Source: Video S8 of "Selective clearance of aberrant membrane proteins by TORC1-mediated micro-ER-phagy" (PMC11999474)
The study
The authors make misfolded or excess membrane proteins build up in the ER of budding yeast, apply stresses such as rapamycin (which mimics starvation by inhibiting TORC1), and ask whether and how the proteins are removed.

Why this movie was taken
It is part of the live imaging of cargo and the vacuole (the yeast lysosome). If Video S8, the cells are doa10Δ vps27Δ: without Doa10 the cargo is not degraded in the usual way and builds up; Vps27 is a subunit of the ESCRT membrane-fission machinery. They had rapamycin (200 nM) for about 30 min. Green: Deg1-Vma12-GFP, the misfolded ER cargo. Magenta: FM4-64, vacuolar membrane. 3D confocal reconstruction, optical sections 0.5 µm, three time points 5 s apart (printed 0 to 10 s), shown with and without green; playback is not real time. No scale bar.

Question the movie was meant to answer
How do the vacuolar membrane and the GFP cargo behave relative to each other over these seconds?

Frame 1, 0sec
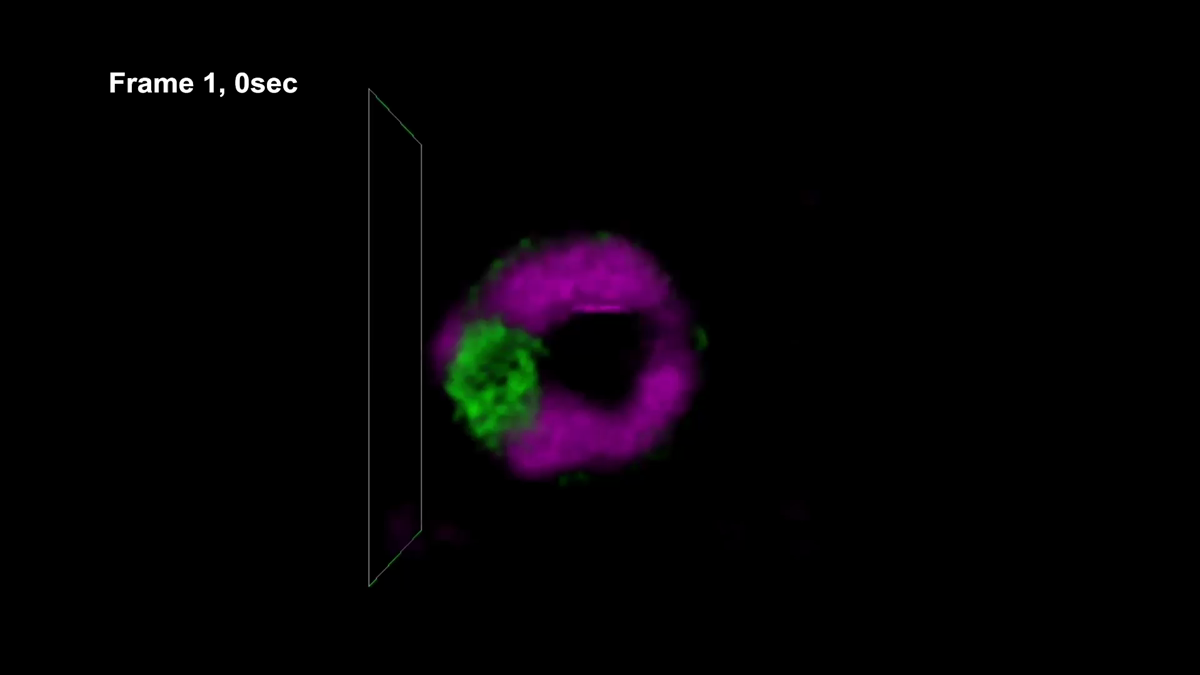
This is a budding yeast cell seen through two membrane systems: the vacuole, the cell's degradative compartment, outlined by FM4-64, and the ER, marked by the misfolded membrane protein Deg1-Vma12-GFP. Normally the ubiquitin ligase Doa10 marks this cargo for extraction and proteasomal destruction. If these are doa10Δ vps27Δ cells, that route is closed and the cargo accumulates in the ER. Rapamycin mimics starvation by inhibiting TORC1, which in yeast promotes autophagy, including microautophagy, in which the vacuolar membrane itself folds around material and pinches it inside. ESCRT proteins are needed for some forms of microautophagy after TORC1 inactivation (PMC7542719), but ER whorls still reached the vacuole in ESCRT mutants during ER stress (PMC4163648), so losing Vps27 might or might not leave engulfment unfinished. The movie tests whether the vacuole takes in cargo-bearing ER.

At the start, one large vacuole, roughly 4.5 µm across, fills much of the cell, and most cargo lies in a rounded, mesh-like body about 1.7 by 2.2 µm nestled into its side. That size and its dimmer interior suggest nuclear envelope ER; faint cargo patches outside the vacuole are probably cortical ER. The vacuolar membrane borders the body on several sides, but this could be ordinary nucleus–vacuole contact rather than uptake. The dark space within the vacuole is probably its lumen, which FM4-64 leaves unstained, though cytoplasm inside a curved vacuole would look the same, so one view cannot establish engulfment.

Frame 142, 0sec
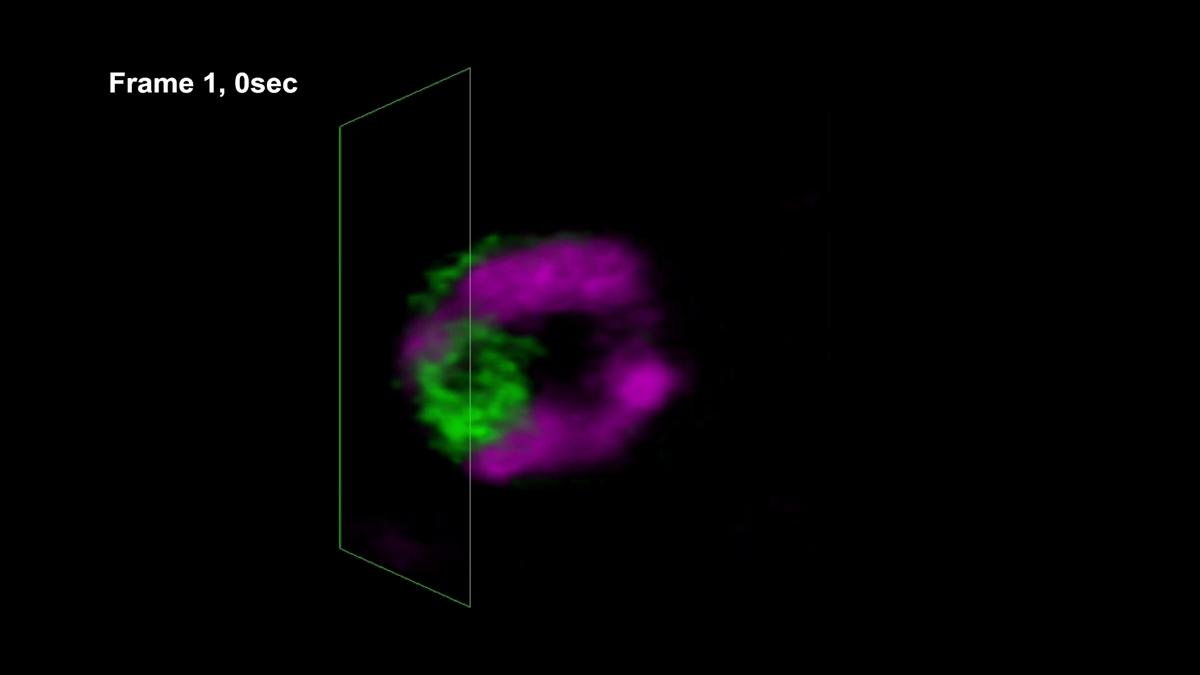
The cell has not moved on in time: the clock still reads 0 s, so the cargo's disappearance and return is display clipping rather than degradation, and the altered outline comes from rotating the same volume. What is new is the vacuole's shape. With the Deg1-Vma12-GFP hidden, the FM4-64 membrane shows a weakly stained recess where the cargo body sits, joining the larger dark space, with a membrane patch on the body's outer side. From that patch a much fainter trace, about a fifth as strong, continues round toward the lower part of the vacuole. The vacuole therefore seems to curve around this ER rather than merely touch one face of it, as expected for a cup-like invagination, though a nucleus pressed into a soft vacuole could look similar.

Seen obliquely, the cargo body has a bright rim and dimmer centre, which strengthens the nuclear envelope reading. Cargo also forms a curved strip outside the vacuole, probably cortical ER. The faint outer trace could be thin membrane or blur from brighter parts, so a closed vacuolar membrane around the cargo is neither shown nor excluded.

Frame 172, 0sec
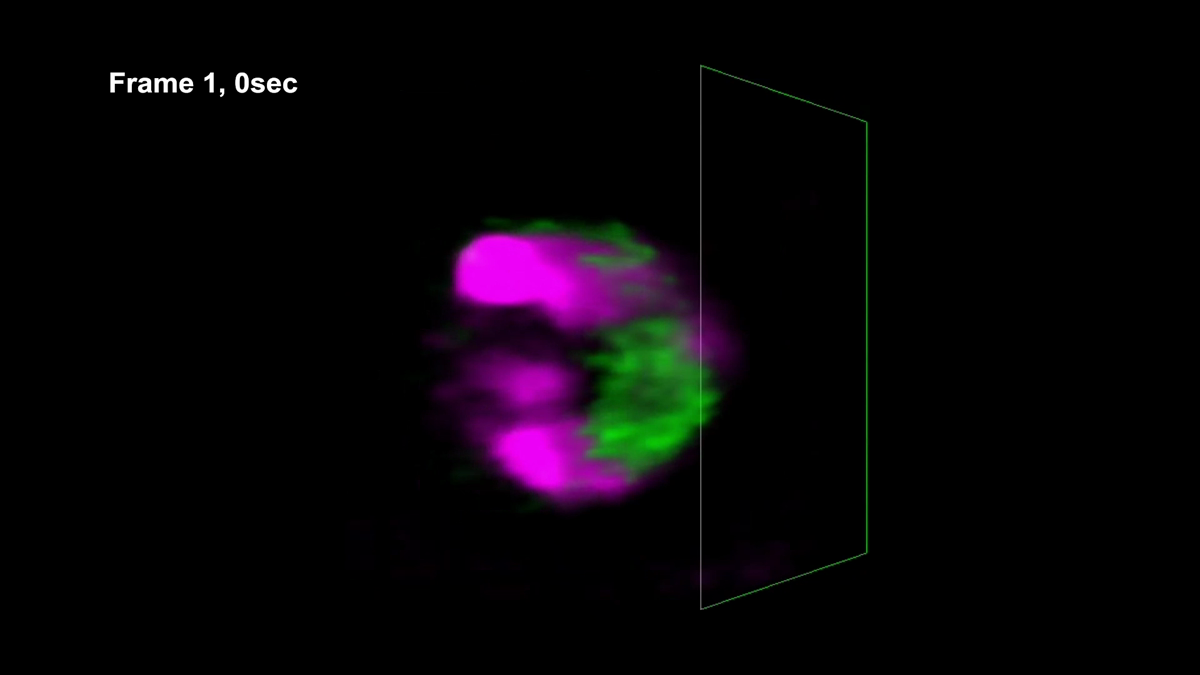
No time has passed: the clock still reads 0 s, and the cell is simply turned through an edge-on view to its other side. From there the cargo-bearing ER lies between two FM4-64-stained arms of the vacuole along much of the imaged depth, so they flank it over more than one plane. That fits a deep vacuolar groove or cup holding probable nuclear envelope, although blur along the optical axis stretches both signals and exaggerates the depth.

Opposite the cargo, the vacuole's wall carries a membrane-rich spot, with much weaker FM4-64 between it and the upper arm, so staining of the vacuole is already uneven. The intense, flat-faced vacuolar patches lie where the optical stack ends, so the vacuole probably continues beyond it; they are not evidence of new membrane accumulation. Whether the arms join there, closing around the cargo, or are separate lobes cannot be decided. Close apposition is supported; active engulfment is not shown by one time point.

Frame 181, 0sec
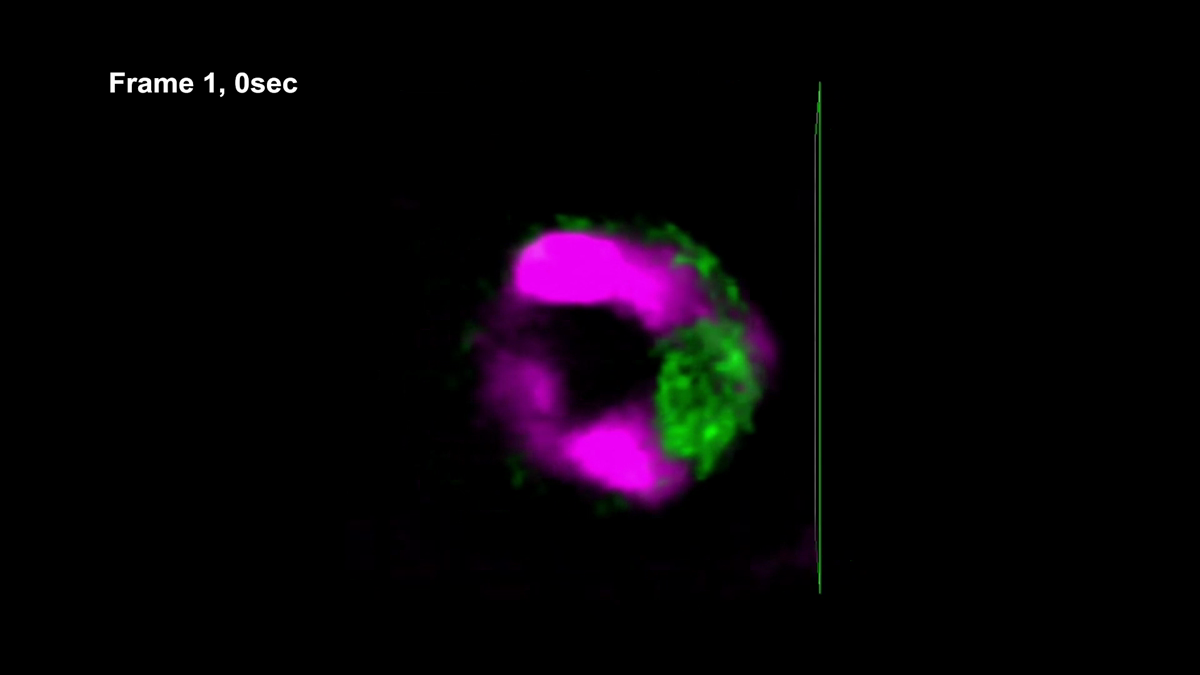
The cell is still at 0 s, so nothing has moved; the same volume has turned until it is seen nearly face-on from its other side. This less blurred view shows the vacuole and the cargo-bearing ER forming one ring around an unstained space. FM4-64-stained membrane makes up most of the ring, and the Deg1-Vma12-GFP body fills the remaining gap, with faint vacuolar membrane outside it. The simplest reading is that the dark space is vacuolar lumen, with the ER pressed into the vacuole's side. No distinct FM4-64 line separates cargo from that space, but a thin membrane could be lost beside the bright signals, so this is not evidence of ER entering the lumen.

From this side the body looks like a patchy mesh without a clear dim centre. That could be the face of a nuclear envelope shell, but folded ER is also possible. Thin cargo patches along the cell's edge, outside the vacuole, strengthen the cortical ER reading.

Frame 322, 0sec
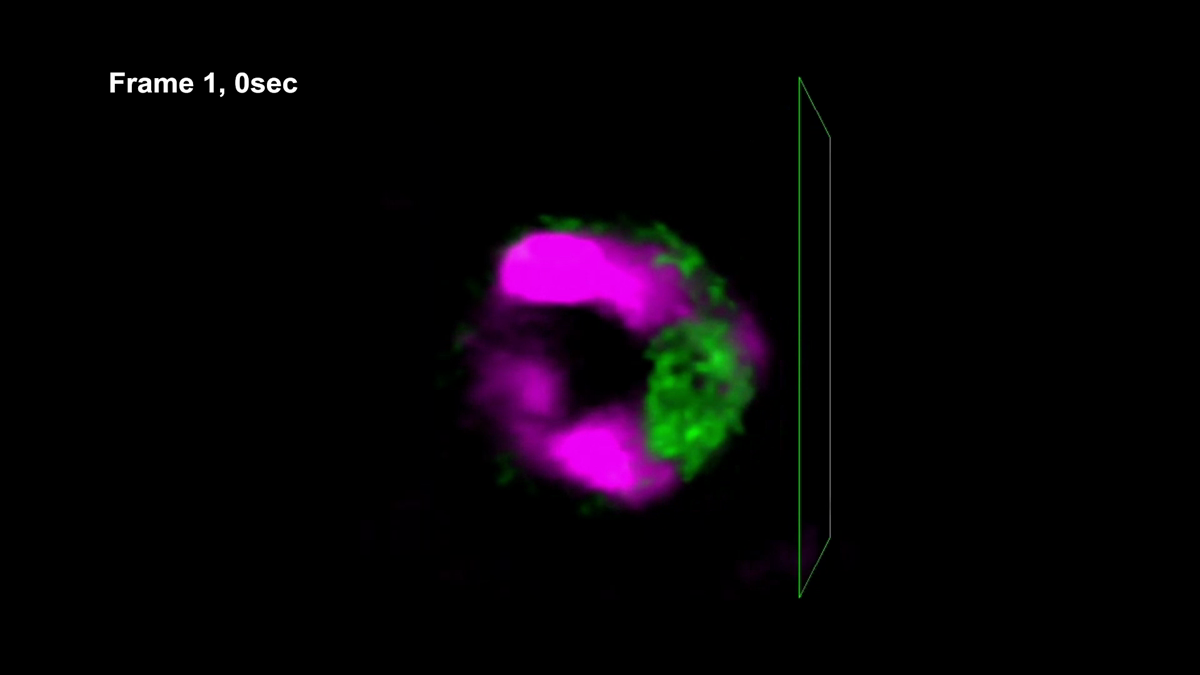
The cell is still at its first time point; the cargo has only been digitally cut away and restored, so neither uptake nor degradation has occurred. With Deg1-Vma12-GFP hidden, the FM4-64-stained vacuole shows its shape from this side: a ring whose upper arm continues as an outer arc beyond the cargo. Past the arc's end a fainter trace, about a quarter of the arc's signal, runs on toward the lower arm. My earlier reading of ER simply pressed into the vacuole's side does not readily explain this outer membrane. The cargo-bearing ER sits in a pocket that the vacuole nearly surrounds in this view, as a cup or invagination would, although a neighbouring vacuolar lobe, or blur across a real opening, could produce the same outline.

On the opposite wall a membrane-rich spot is joined to the lower arm and more weakly to the upper one. No continuous FM4-64 boundary separates the recess from the central dark space, so that space could be lumen or cytoplasm within a curved vacuole. ESCRT-dependent closure would be the missing step if this is microautophagy, but a static view cannot show stalled fission.

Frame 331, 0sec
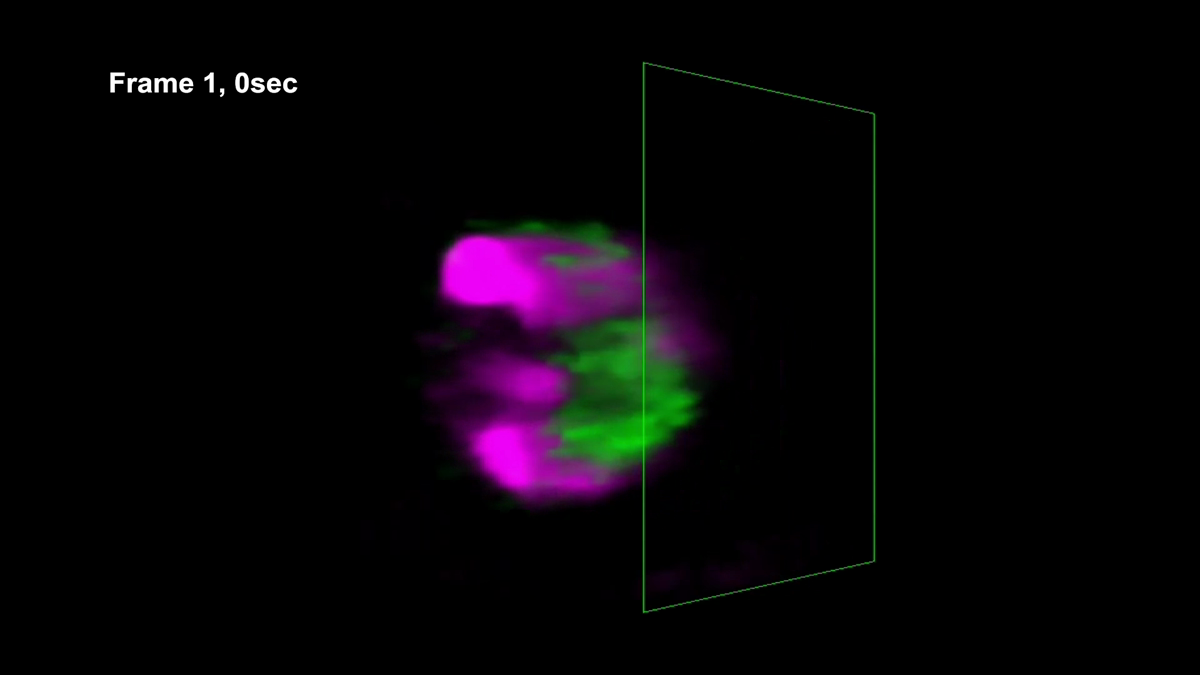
The cell is still at 0 s, so the vacuole has not closed on its cargo: the central space narrows, and a vacuolar patch seems to meet the cargo body, only because the volume is turning to an oblique view. The faint FM4-64 arc stays on the body's outer side through the turn and still runs into the upper vacuolar arm, making a chance overlap of separate depths less likely. But it covers only part of that side. Lower down, the Deg1-Vma12-GFP body reaches the outer edge with no clear vacuolar membrane over it, so any cup is probably incomplete, unless thin membrane there is too dim to see.

The body again shows stronger cargo signal around a dimmer middle, favouring a nuclear envelope shell over the folded ER I considered face-on. Separate cargo strips lie over the vacuole's outer surface, as expected for cortical ER between vacuole and plasma membrane, not cargo inside the lumen.

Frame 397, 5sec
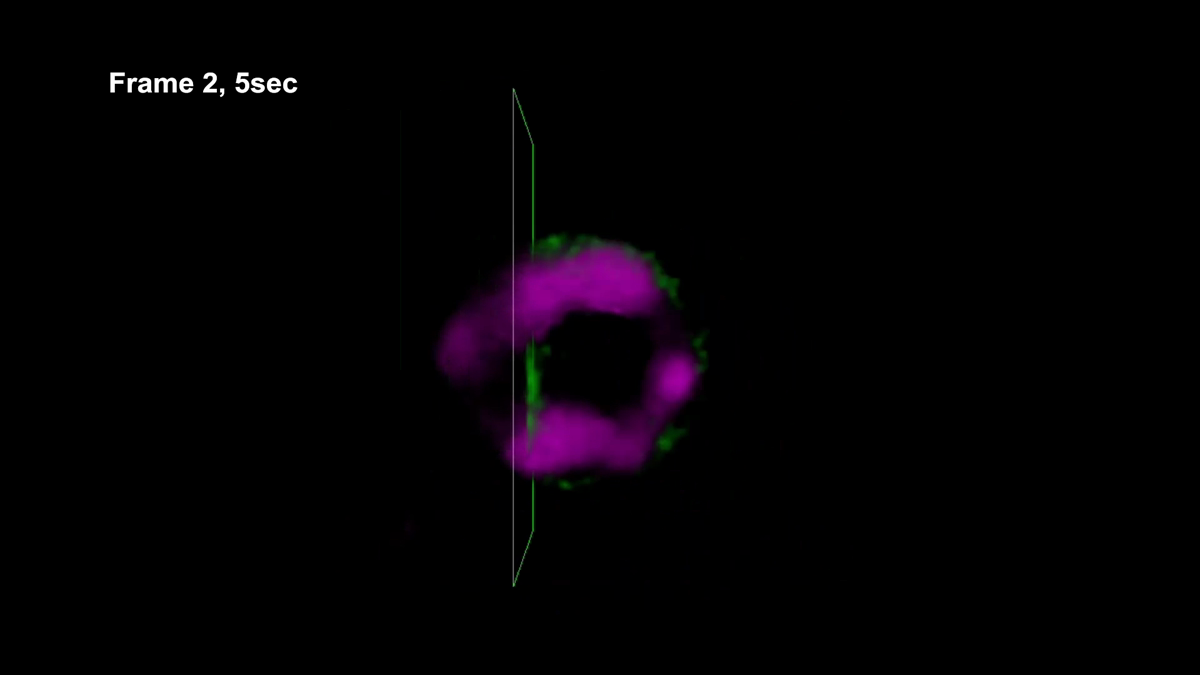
The cell has now advanced 5 s, and the vacuole still curves around its cargo-bearing ER without visibly completing closure. Before the display cuts most of it away, the Deg1-Vma12-GFP body occupies the same recess, so its loss from view is not uptake or degradation. With cargo hidden, the FM4-64-stained outer arm again extends from the upper vacuole around the recess to a blunt end, with only a faint trace toward the lower arm. Its presence in a second stack makes it a real vacuolar extension, though not proof of active engulfment.

Compared with the same view at 0 s, FM4-64 is about a fifth weaker overall while cargo is about two fifths stronger. Both organelles keep their places, so a small shift of the cell through the optical sections, sampling more ER and less vacuole, explains this better than membrane traffic. It can also explain the thinner wall on the vacuole's far side, where the membrane-rich spot stays in place at similar strength. The cargo body keeps its width of about 1.7 µm but is more evenly filled; the weaker dim centre makes nuclear envelope less secure and keeps folded ER possible. The remaining cargo sliver borders the unstained space without visible FM4-64 between them, so whether that space is lumen remains unresolved.

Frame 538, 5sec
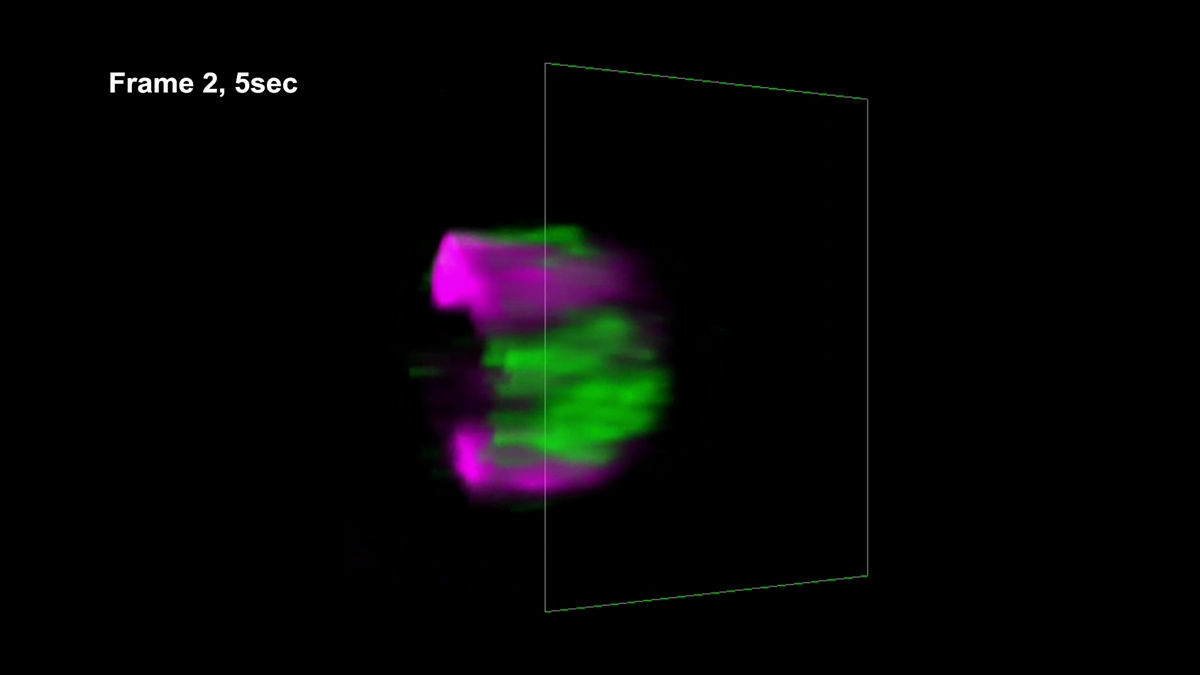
The vacuole holds its open, curved shape around the cargo-bearing ER; the clock remains at 5 s, so removing and restoring Deg1-Vma12-GFP and turning the cell involve no trafficking. With all cargo hidden, the FM4-64-stained outer arm still ends short of the lower arm, with only faint signal across the gap, and no clear membrane separates the recess from the central dark space. Restored, the cargo fills this recess as a patchy mesh.

Turned edge-on, that ER sits between upper and lower vacuolar arms, extending beyond their stronger signal at the end away from the flat stack boundary. Much of its outward face lacks visible vacuolar membrane, favouring a groove or incomplete cup over enclosure, although bright cargo could mask weak FM4-64. Its lengthwise streaks are mostly optical-axis blur, so they cannot distinguish nuclear envelope from folded ER. ESCRT-dependent fission remains untested here: no narrow neck awaiting closure is visible.

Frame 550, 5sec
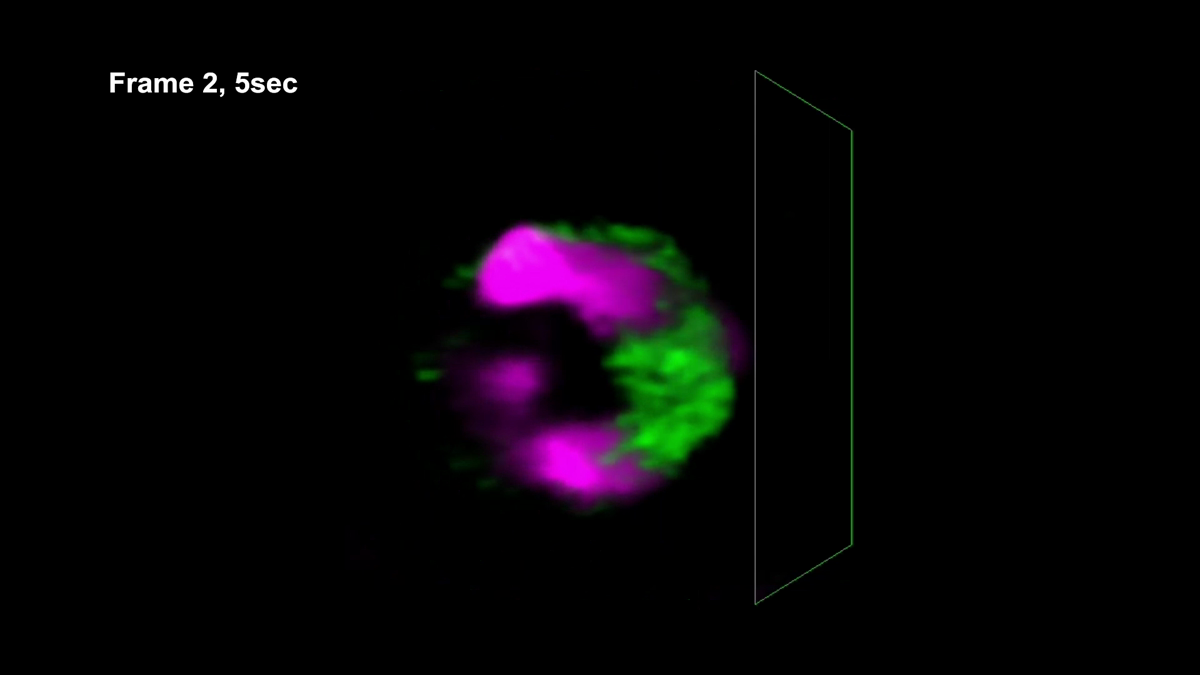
The vacuole still cups the cargo-bearing ER without closing around it. The clock remains at 5 s, so the dark space widens and a separate membrane spot emerges only because the volume is turning toward its other face. The Deg1-Vma12-GFP mesh spans the opening between the two vacuolar arms, and faint FM4-64 membrane again lies outside its upper part only, supporting an incomplete cup.

Opposite the cargo, the membrane-rich spot sits where it did in this view at 0 s, at nearly the same strength; only the wall joining it to the two arms has become about half as bright. The vacuole has therefore not fragmented, and a small shift through the optical sections, which would miss part of that wall, is enough to explain the change. No dim centre shows in the cargo body, but the surface of a nuclear envelope shell could also look like mesh, so folded ER remains only an alternative. Thin cargo strips outside the upper arm remain consistent with cortical ER.

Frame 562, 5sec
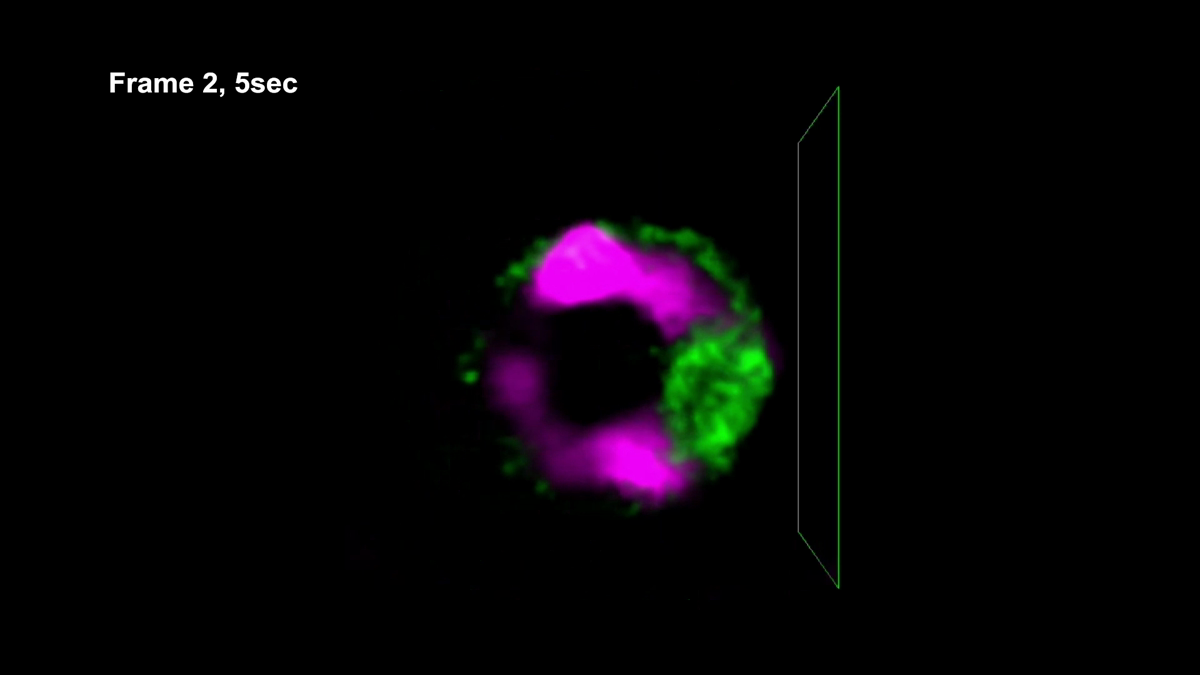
The vacuole has not moved, since the clock still reads 5 s, but the volume has turned nearly face-on, where optical-axis blur distorts it least. The Deg1-Vma12-GFP body now resolves as a rounded mesh with a brighter rim and a patchy, dimmer middle, about 1.9 µm wide. That is roughly what a yeast nucleus should measure, so I return to nuclear envelope as the likelier reading and weaken the folded-ER alternative. A thin cargo strip follows the outside of the upper vacuolar arm down to this body, and scattered patches mark other parts of the cell edge, as expected for cortical ER, perhaps connected to the nuclear envelope. One tiny, dim cargo speck lies in the central dark space beside the body's inner edge, where the body had a short spur at 0 s; it is probably the tip of an ER projection, but a fragment in the lumen cannot be excluded.

The far-side membrane spot joins the lower arm through weak FM4-64 signal, so it is probably part of the vacuolar wall. If the cell lacks Vps27, it could instead be an enlarged endosome, the class E compartment, which sits beside the vacuole in vps27Δ cells (PMC7542719). Outside the cargo only a faint FM4-64 sliver shows in this view, but the bright cargo may hide more membrane, so enclosure is unsupported rather than excluded.

